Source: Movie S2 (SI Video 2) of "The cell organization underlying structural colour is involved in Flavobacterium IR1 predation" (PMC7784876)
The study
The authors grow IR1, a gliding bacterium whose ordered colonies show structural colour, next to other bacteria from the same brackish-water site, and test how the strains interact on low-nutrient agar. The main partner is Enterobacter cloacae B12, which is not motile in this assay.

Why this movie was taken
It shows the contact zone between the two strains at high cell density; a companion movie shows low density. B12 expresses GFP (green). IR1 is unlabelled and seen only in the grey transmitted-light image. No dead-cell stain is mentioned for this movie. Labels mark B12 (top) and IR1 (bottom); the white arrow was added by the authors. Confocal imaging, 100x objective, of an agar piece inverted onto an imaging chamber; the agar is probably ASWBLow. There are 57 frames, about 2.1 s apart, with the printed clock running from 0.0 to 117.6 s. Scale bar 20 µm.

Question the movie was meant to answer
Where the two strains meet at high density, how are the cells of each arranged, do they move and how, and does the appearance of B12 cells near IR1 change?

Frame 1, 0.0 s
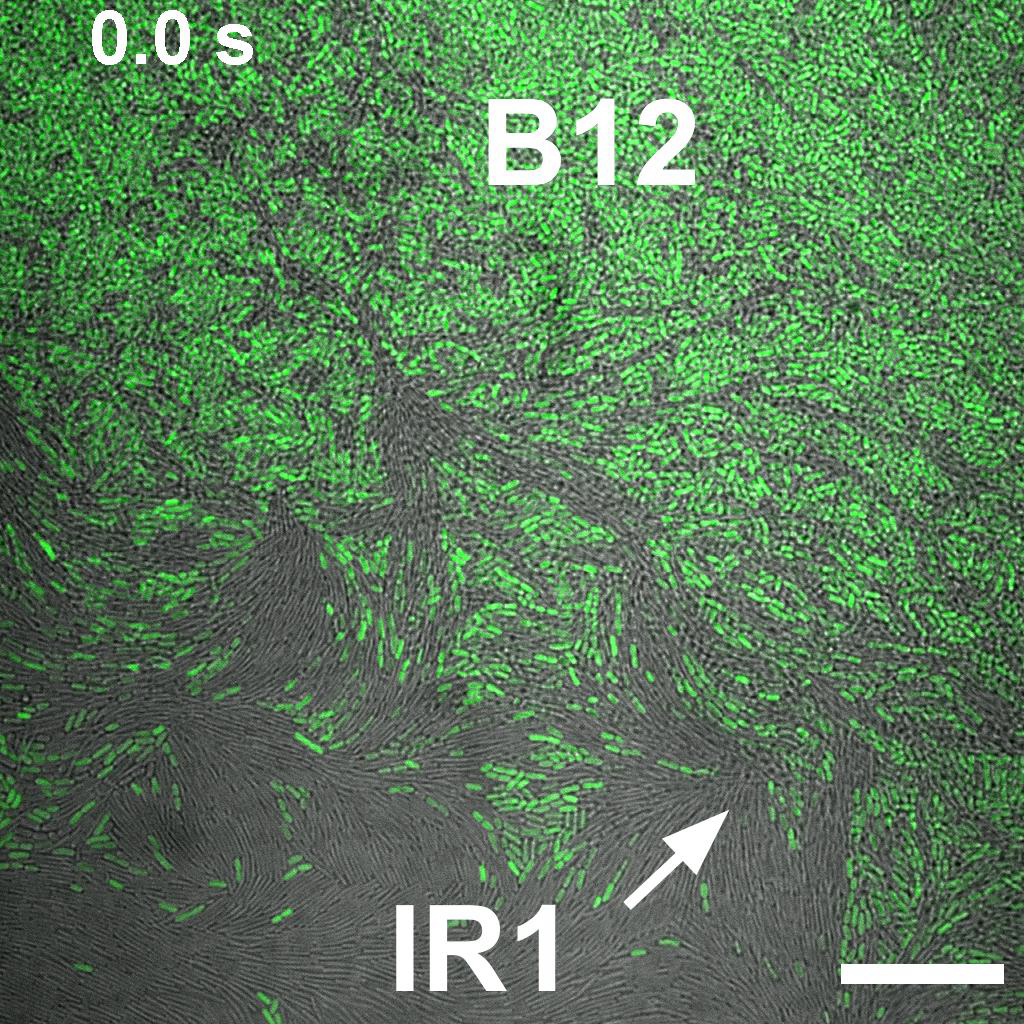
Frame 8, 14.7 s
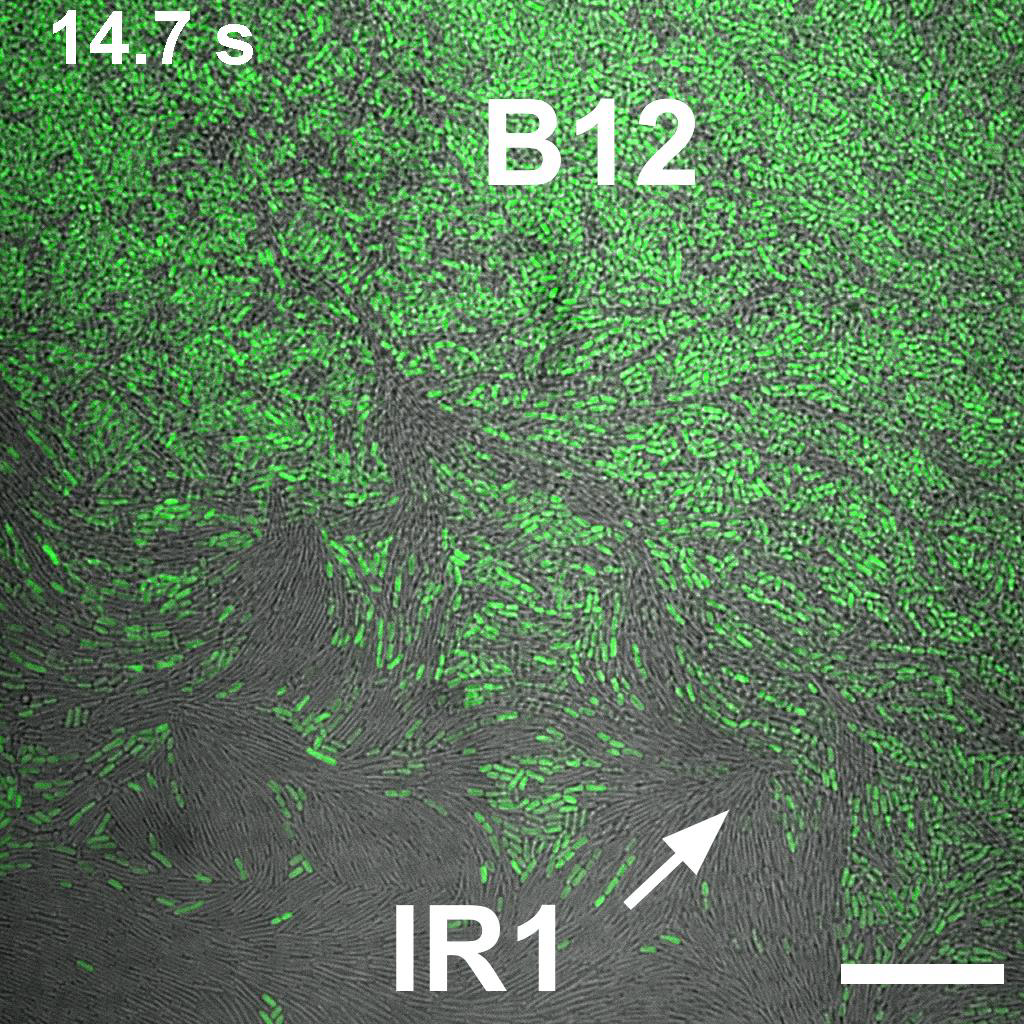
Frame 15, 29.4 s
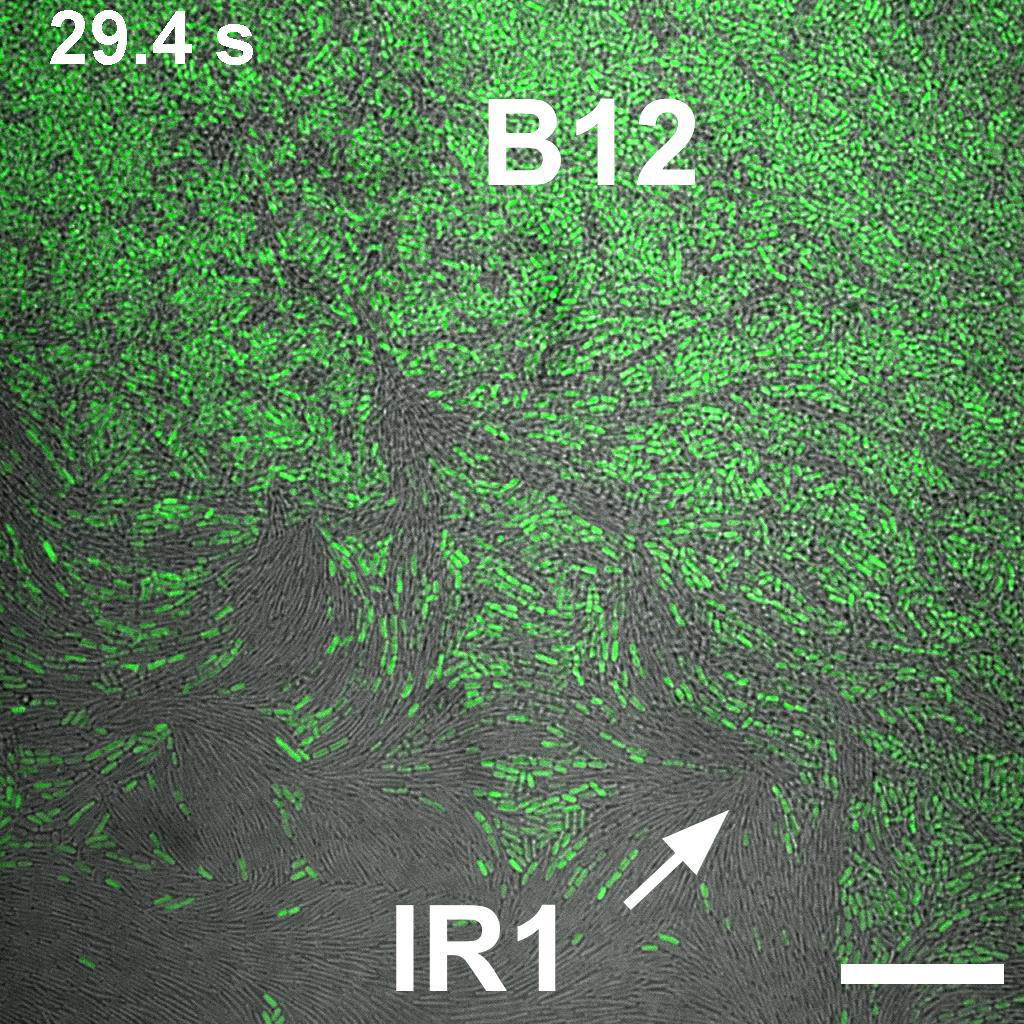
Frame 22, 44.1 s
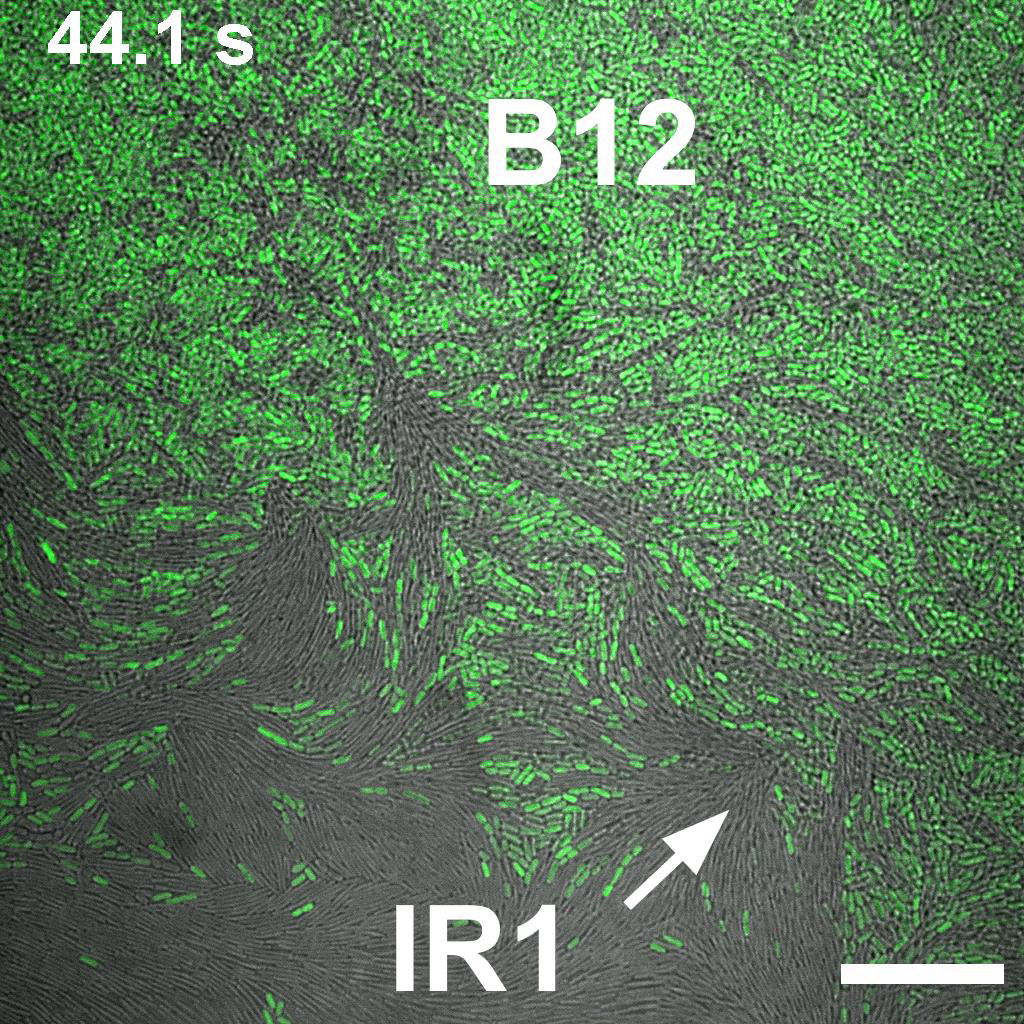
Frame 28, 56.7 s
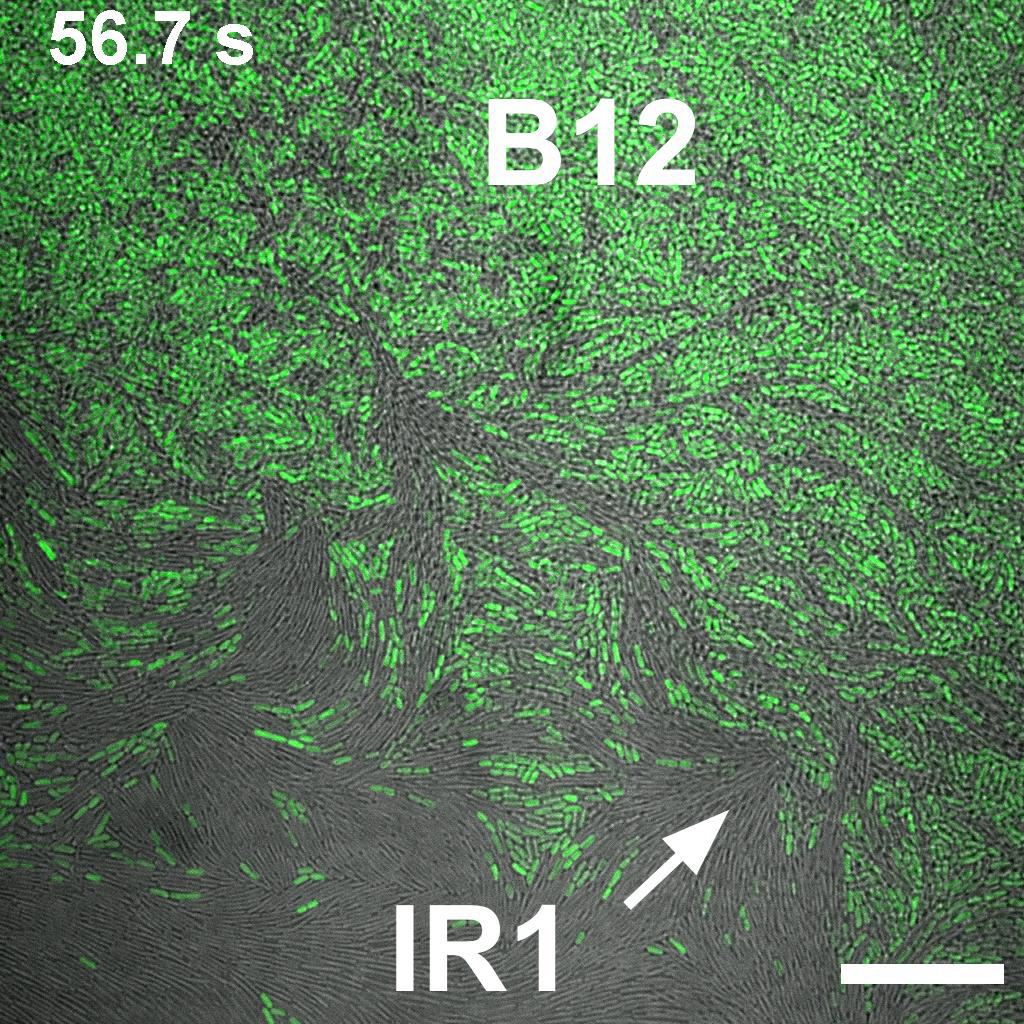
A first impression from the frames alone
IR1 advances at comet-like alignment defects, while B12 persists at a three-sided one. Seen: the arrowed tip, where IR1 streams fan into a point, moves unevenly about 8-10 µm into B12, and the cone tip also shifts. The triangular B12 island, bordered by streams of different orientation, stays in place throughout. Established: in aligned layers of gliding Myxococcus, comet-shaped defects draw cells in and triangular ones push cells out (cited in the summary). Inference: defect geometry, more than contact alone, may decide where IR1 breaks through and where B12 finds refuge in a mixed two-species layer.

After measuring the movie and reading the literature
Arrowed invasion tip is one comet-shaped alignment defect
In one movie, the single point marked by the authors where gliding bacteria push into their prey is a comet-shaped flaw in cell alignment that moves about 9 µm nose-first in two minutes, and one patch of prey sits on a three-sided flaw, but across the few other flaws that could be measured their shape did not predict where prey was lost or kept.

Flavobacterium IR1 glides as a dense aligned sheet into nonmotile Enterobacter B12. The first reader proposed that alignment defects set the outcome: comets let IR1 through, three-sided defects shelter B12.

The test this needs is an association between defect sign and outcome, and it came out negative. With 6 lasting defects of each sign in the mixed zone, net motion, local B12 coverage and coverage change did not differ. Two -1/2 defects lie in nearly B12-free IR1. Replicate contact zones and any manipulation of defects are missing, and the low-density movie has no aligned layer, so cause is untested.

The geometry at the two main sites is right. The arrowed tip, one of one, winds by +1/2 in 57 of 57 frames at 16 px smoothing; the triangular patch, one of one, winds by -1/2 in 54-57 of 57. The tip core travels 9.4 µm in its own head direction, about 0.09 µm/s. Drift is below 0.1 µm. B12 coverage in its path falls to 0.43 of its start, more than in any of 136 overlapping comparison boxes. The authors chose this tip, so it is not a random comet, and its long track breaks up at the finest smoothing. The cone tip shifts about 2.8 µm, but its winding is unstable.

The patch stays as a patch, but that is ordinary: it keeps 0.96 of its coverage, and 23% of 91 comparable boxes lose as much or more. Its cells are not held. The GFP pattern correlates only 0.22 between first and last frames, and 12 of 16 overlapping windows in it are less persistent than the density-matched median. Persistence rises with local B12 density.

The simplest reading, an inference, is that an aligned gliding sheet carries such defects anyway, and that a patch squeezed by three streams has -1/2 winding by geometry. The defect would then be a consequence of the patch, not its protector.

The source paper reports the arrowed advance and shows B12 islands between IR1 lines; a keyword search found no alignment defects in its text. The nearest work opened predicts self-propelled comets and attraction of negative defects to active/passive boundaries, and Myxococcus colonies follow active nematic theory on average. What remains new is one example in a two-species layer. A likely relevant Pseudomonas paper was not found in the search. I rate it a new case of known physics, of modest interest.

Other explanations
1) Defect geometry decides breakthrough and refuge (the reader's inference). For: both chosen sites have the predicted sign (1 tip, 1 island); the B12 loss ahead of the tip is exceptional; at 16 px smoothing 6 of 6 unmasked +1/2 defects have headward net motion (0.1-9.4 µm). Against: headward count is 5 of 9 at 8 px, 5 of 6 at 12 px and 1 of 2 at 22 px, and many of the motions are within about 1 µm noise; no sign-dependent B12 loss or retention; two -1/2 defects in nearly B12-free IR1 (coverage 0.03-0.10; one is partly beside the overlay). The authors chose the marked tip, so it is not a random sample. About 12%.
2) -1/2 defects are attracted to active/passive boundaries (theory plus cited experiments in PMC9929493). For: B12-rich spots have -1/2 somewhat more often than +1/2 (889 vs 538 overlapping samples of one frame). Against: coverage is raised around both signs (median 0.33 for -, 0.28 for +, 0.17 with none), as disordered mixed zones would give. About 15%; compatible with the best explanation.
3) Artefact (drift, arrow, smoothing): excluded for tip and island, about 3%; likely for the cone tip as a stable comet.

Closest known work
Nearest opened: PMC9929493 (passages): theory that +1/2 defects self-propel and -1/2 are attracted to active/passive interfaces, citing experiments; same physics, no predator or prey. What is left as new is only an example: one +1/2 at an invasion tip and one -1/2 at a prey patch in a two-species layer. PMC7784876 (source, opened): same advance and B12 islands, no defects found. PMC11754464 (passages): M. xanthus gliding nematic, average flows at defects agree with active nematic theory; single species. PMC11135144 (one passage): swarming bacteria, biological role of defects called unclear, divergent flow at -1/2. PMC8963879 (passages): +1 aster order and invasion advantage for longer cells, growth-driven, competition simulated. PMC10495355 (passages): M. xanthus invading E. coli via trails and swarms, no defects in passages read. PMC12376047 (passages): nonmotile bacteria carried by a structurally coloured glider. Meacock et al. (Nat Phys, Pseudomonas) was seen only as a citation; the title search did not return it, so it is unread and could reduce novelty further.

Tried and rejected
Optical flow of GFP gave impossible speeds where B12 is sparse; not used. 10 px tracking found about 165 defects of each sign, mostly static disorder in packed B12; not used. First-pass impression that all +1/2 defects move headward failed at finer smoothing. A +1/2 moving 8.9 µm under the IR1 label (mask 0.52) was excluded. Cone tip as a second comet: not established. Island as a special refuge: not supported. A check was a syntax error; a check could not display supplementary images.

